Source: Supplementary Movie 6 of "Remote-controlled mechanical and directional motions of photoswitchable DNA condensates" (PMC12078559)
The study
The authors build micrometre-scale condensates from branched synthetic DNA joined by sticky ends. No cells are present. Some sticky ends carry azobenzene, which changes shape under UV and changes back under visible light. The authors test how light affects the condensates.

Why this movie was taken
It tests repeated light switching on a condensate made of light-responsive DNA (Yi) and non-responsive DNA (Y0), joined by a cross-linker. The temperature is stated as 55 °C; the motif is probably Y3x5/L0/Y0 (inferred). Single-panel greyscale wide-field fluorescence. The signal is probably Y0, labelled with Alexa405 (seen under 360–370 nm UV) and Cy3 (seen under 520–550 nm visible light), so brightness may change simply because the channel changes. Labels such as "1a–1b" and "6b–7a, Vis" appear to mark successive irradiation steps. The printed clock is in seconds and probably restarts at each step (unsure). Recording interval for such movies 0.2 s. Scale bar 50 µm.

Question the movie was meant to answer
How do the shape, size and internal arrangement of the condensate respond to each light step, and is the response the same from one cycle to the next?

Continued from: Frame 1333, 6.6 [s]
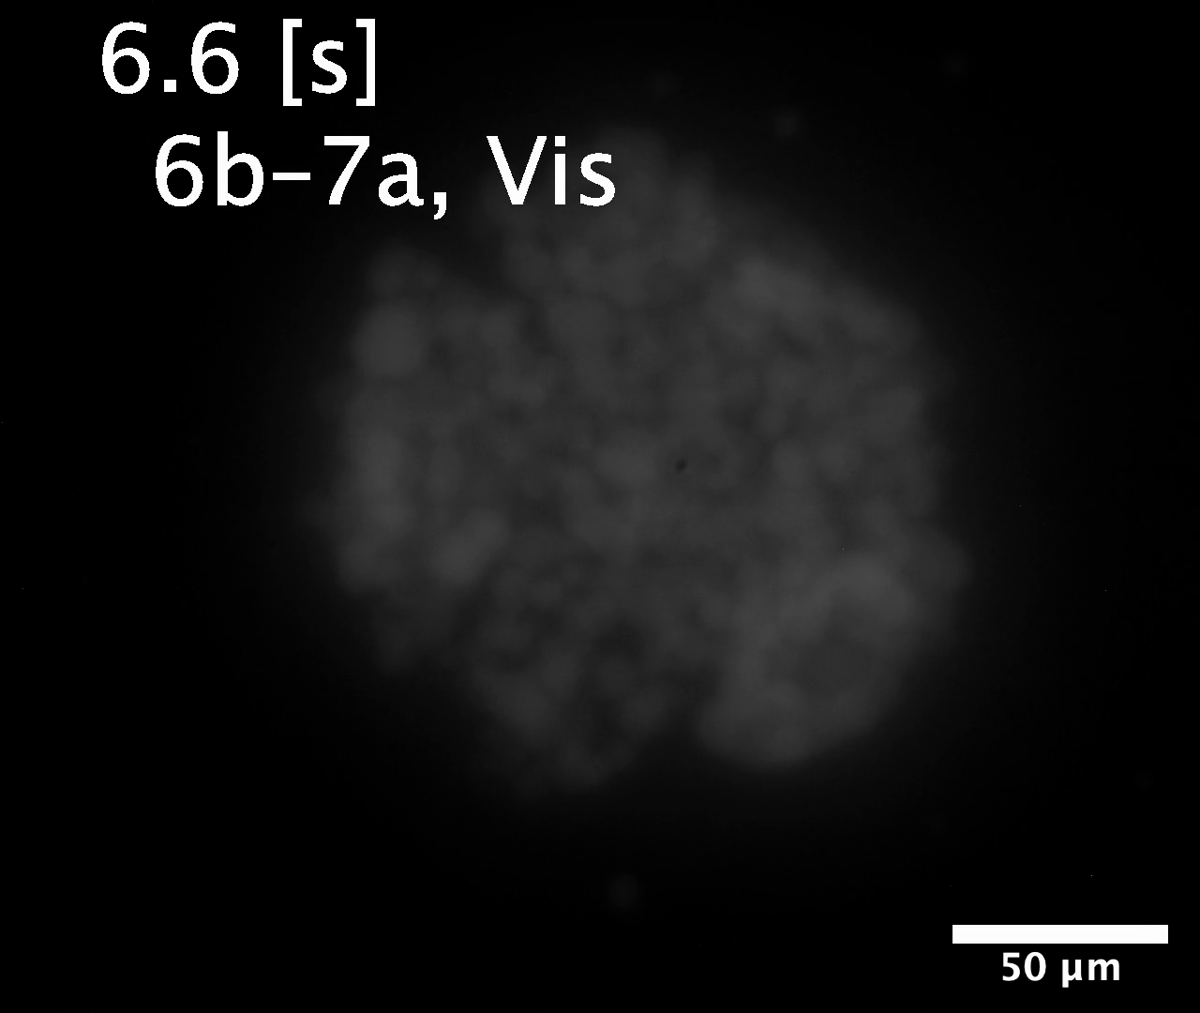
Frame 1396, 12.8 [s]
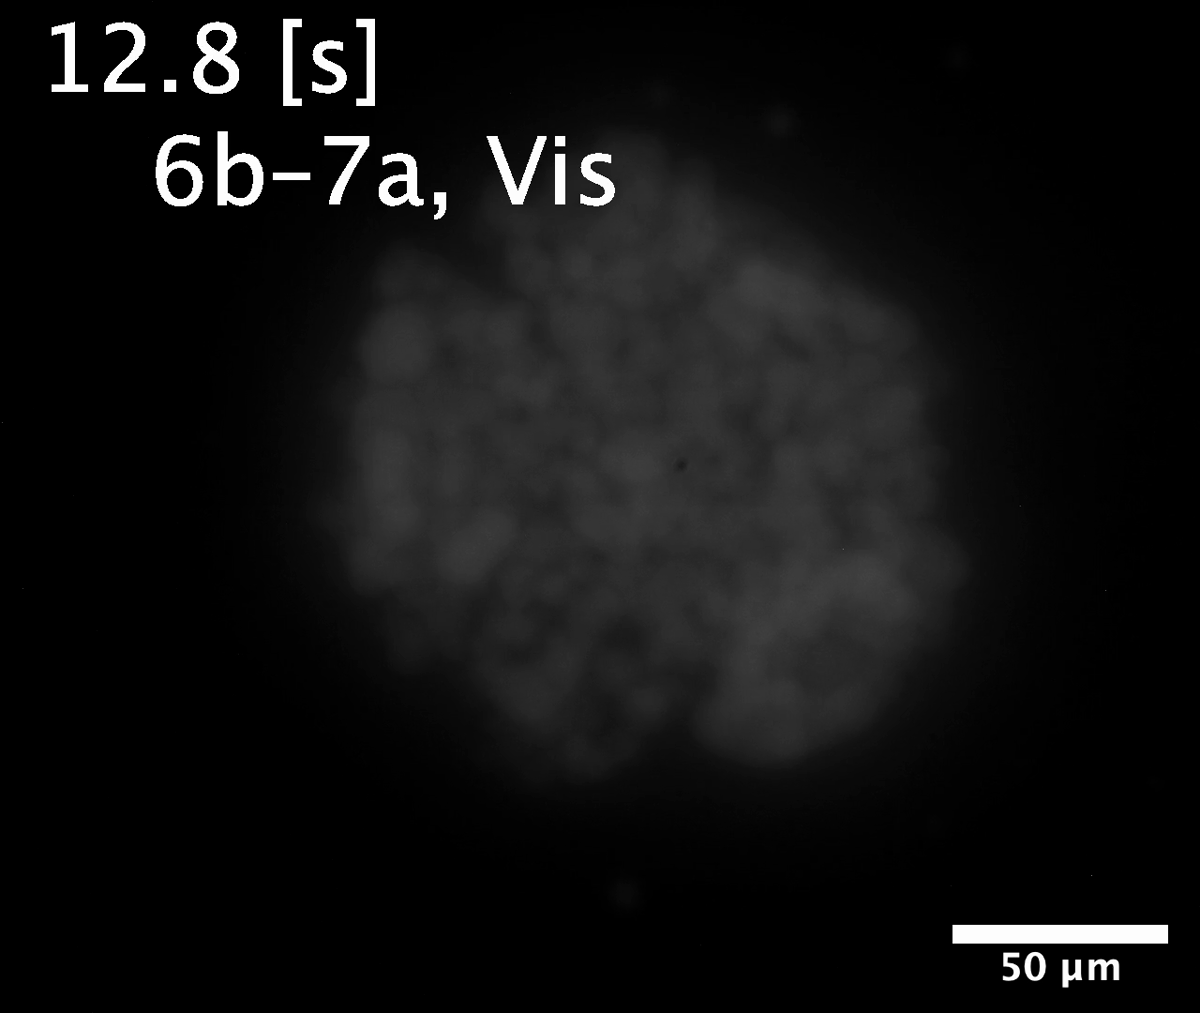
The matrix keeps tightening under visible light, as trans azobenzene probably goes on restoring Yi bonds. Over 6.2 s the large flank domain and the oblong body each creep about 1.5–2 µm inward and the lower rim withdraws roughly 1–2 µm, while the opposite flank and the raft beside the lower notch hardly move. The domains draw together by a further 2% or so, to about 148 µm across, at about 0.3% per second, nearly the same pace as in the preceding 6 s. The isolated grain below the rim stays put, so this is not whole-field drift. A steady creep, without the early rush of the first five recoveries, fits slow draining or relaxation of an already compact network better than release of fresh swelling.

The pull has the same lopsided direction as in the fifth recovery, supporting a lasting mechanical difference, such as anchoring or a stiffer network on the opposite side. The seams beside the top lobe and lower raft remain open, and the oblong body keeps its elongated outline, showing no rounding that would indicate fusion. The slight dimming is probably Cy3 bleaching.

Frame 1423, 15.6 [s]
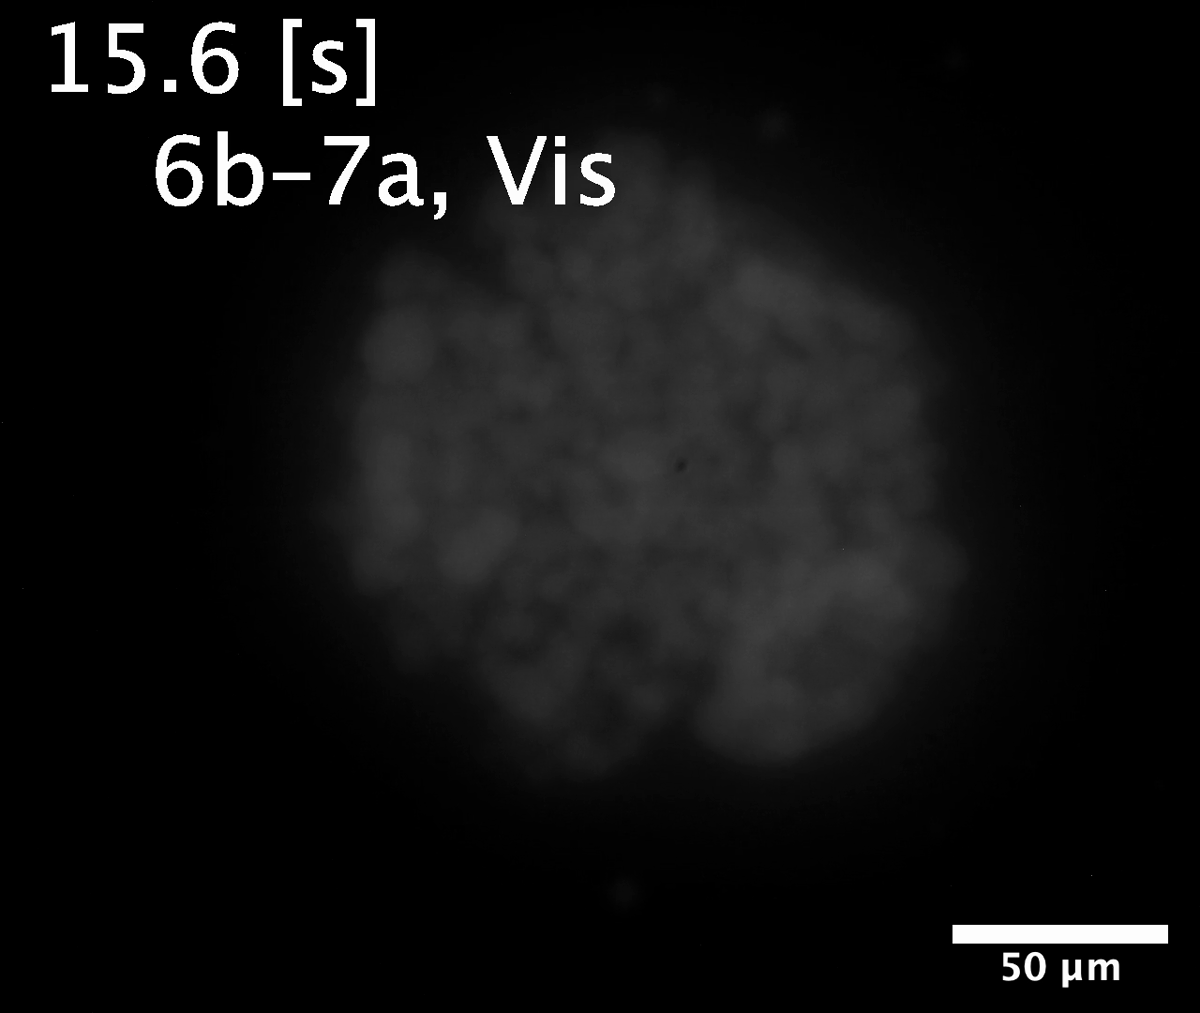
The network is still tightening slowly, probably as visible light restores the last available Yi bonds in a matrix that drains with difficulty. Over 2.8 s the domains draw together by about 0.7%, roughly 0.3% per second, little slower than before. Because the interval is short, the large flank domain, the oblong body and the raft beside the lower notch each move less than about 1 µm, and the condensate remains close to 148 µm across. The visible-light step has thus made the domain pattern about 5% more compact without reaching a plateau by the end of the movie. It is still far from the original 115 by 130 µm.

A faint grain outside the upper flank drifts about 1.5–2 µm while the nearby edge and the isolated lower grain stay put. Brownian motion or weak local flow could explain this; it does not show contraction.

The seams stay open and the oblong body does not round up, so neither healing nor fusion is evident. Slight dimming is probably Cy3 bleaching.

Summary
The condensate behaves as DNA domains (probably Y0-rich) held in a light-responsive Yi matrix. UV probably drives azobenzene to cis and opens Yi bonds, so the matrix loosens and expands; visible light probably restores trans, re-pairs Yi ends and draws it together. The domains mostly keep their widths and neighbours, so the matrix between them stretches and shrinks. The movie shows only the view from above, so water uptake and spreading flat over a surface cannot be separated.

It began as a smooth body of 115 by 130 µm. The first UV step spread it to about 185 by 210 µm within about 4 s, and visible light contracted it to about 143 µm by 18.2 s, mostly in the first 6–9 s. The second and third cycles swelled to about 200 and 196 µm and contracted to about 149 and 147 µm. The fourth swelled more slowly, needing 7.0 s to spread its domains as far as the third had in 4 s, while seams opened at the rim. The fifth spread less, to about 180 µm, even after 9 s. The sixth UV step caused no measurable expansion by 6.4 s; visible light then made the domain pattern about 5% more compact, to about 148 µm across by 15.6 s, still creeping.

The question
The movie answers partly. UV expands the condensate and visible light contracts it, with domains carried by the matrix and their arrangement largely kept. The response is not the same each cycle. Domain spacing grows about 1.3-fold in the second, third and fourth UV steps, but the fourth is slower; it grows only about 1.2-fold in the fifth and not at all in the sixth. The fifth and sixth contractions exceed the swelling before them. Light still has an effect in the sixth cycle: the inward creep of about 0.4% per second under visible light stops during UV and resumes afterwards. Recovered width stays near 143–150 µm (4b–5a, 18.0 s; 6b–7a, 15.6 s), never returning to 115 µm (1a–1b, 0.0 s), while the outline becomes notched. The frames cannot show why swelling fades: UV dose, azobenzene switching, temperature or network damage remain possible. Wide-field blur and focus shifts limit sizes, and there is only one condensate.

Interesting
1. The first cycle leaves a lasting expansion; the second adds a few per cent to the width, the third and fourth little more, and the sixth begins to take some back. Yi motifs may have escaped, or the network may have reset into a looser arrangement. I am sure of the size change but not its cause. Label Yi separately, measure it in the surrounding solution, and extend visible light to minutes.

2. Seams beside the top lobe and lower raft reopen in the same places and heal incompletely, and contraction is lopsided. This suggests mechanical memory, with weak contacts or local anchoring. I am fairly confident of the seams, less so of anchoring. Compare passivated with sticky surfaces, and test whether brief heating erases the seams.

3. The central body rounds in the fourth and fifth swellings and turns angular during the fourth contraction, as a fluid drop squeezed by its neighbours might. Confidence is low to moderate, because it was also angular when swollen in the third cycle, grains may overlap, and the focus shifts at times. Confocal stacks and photobleaching recovery within domains would test fluidity and overlap.

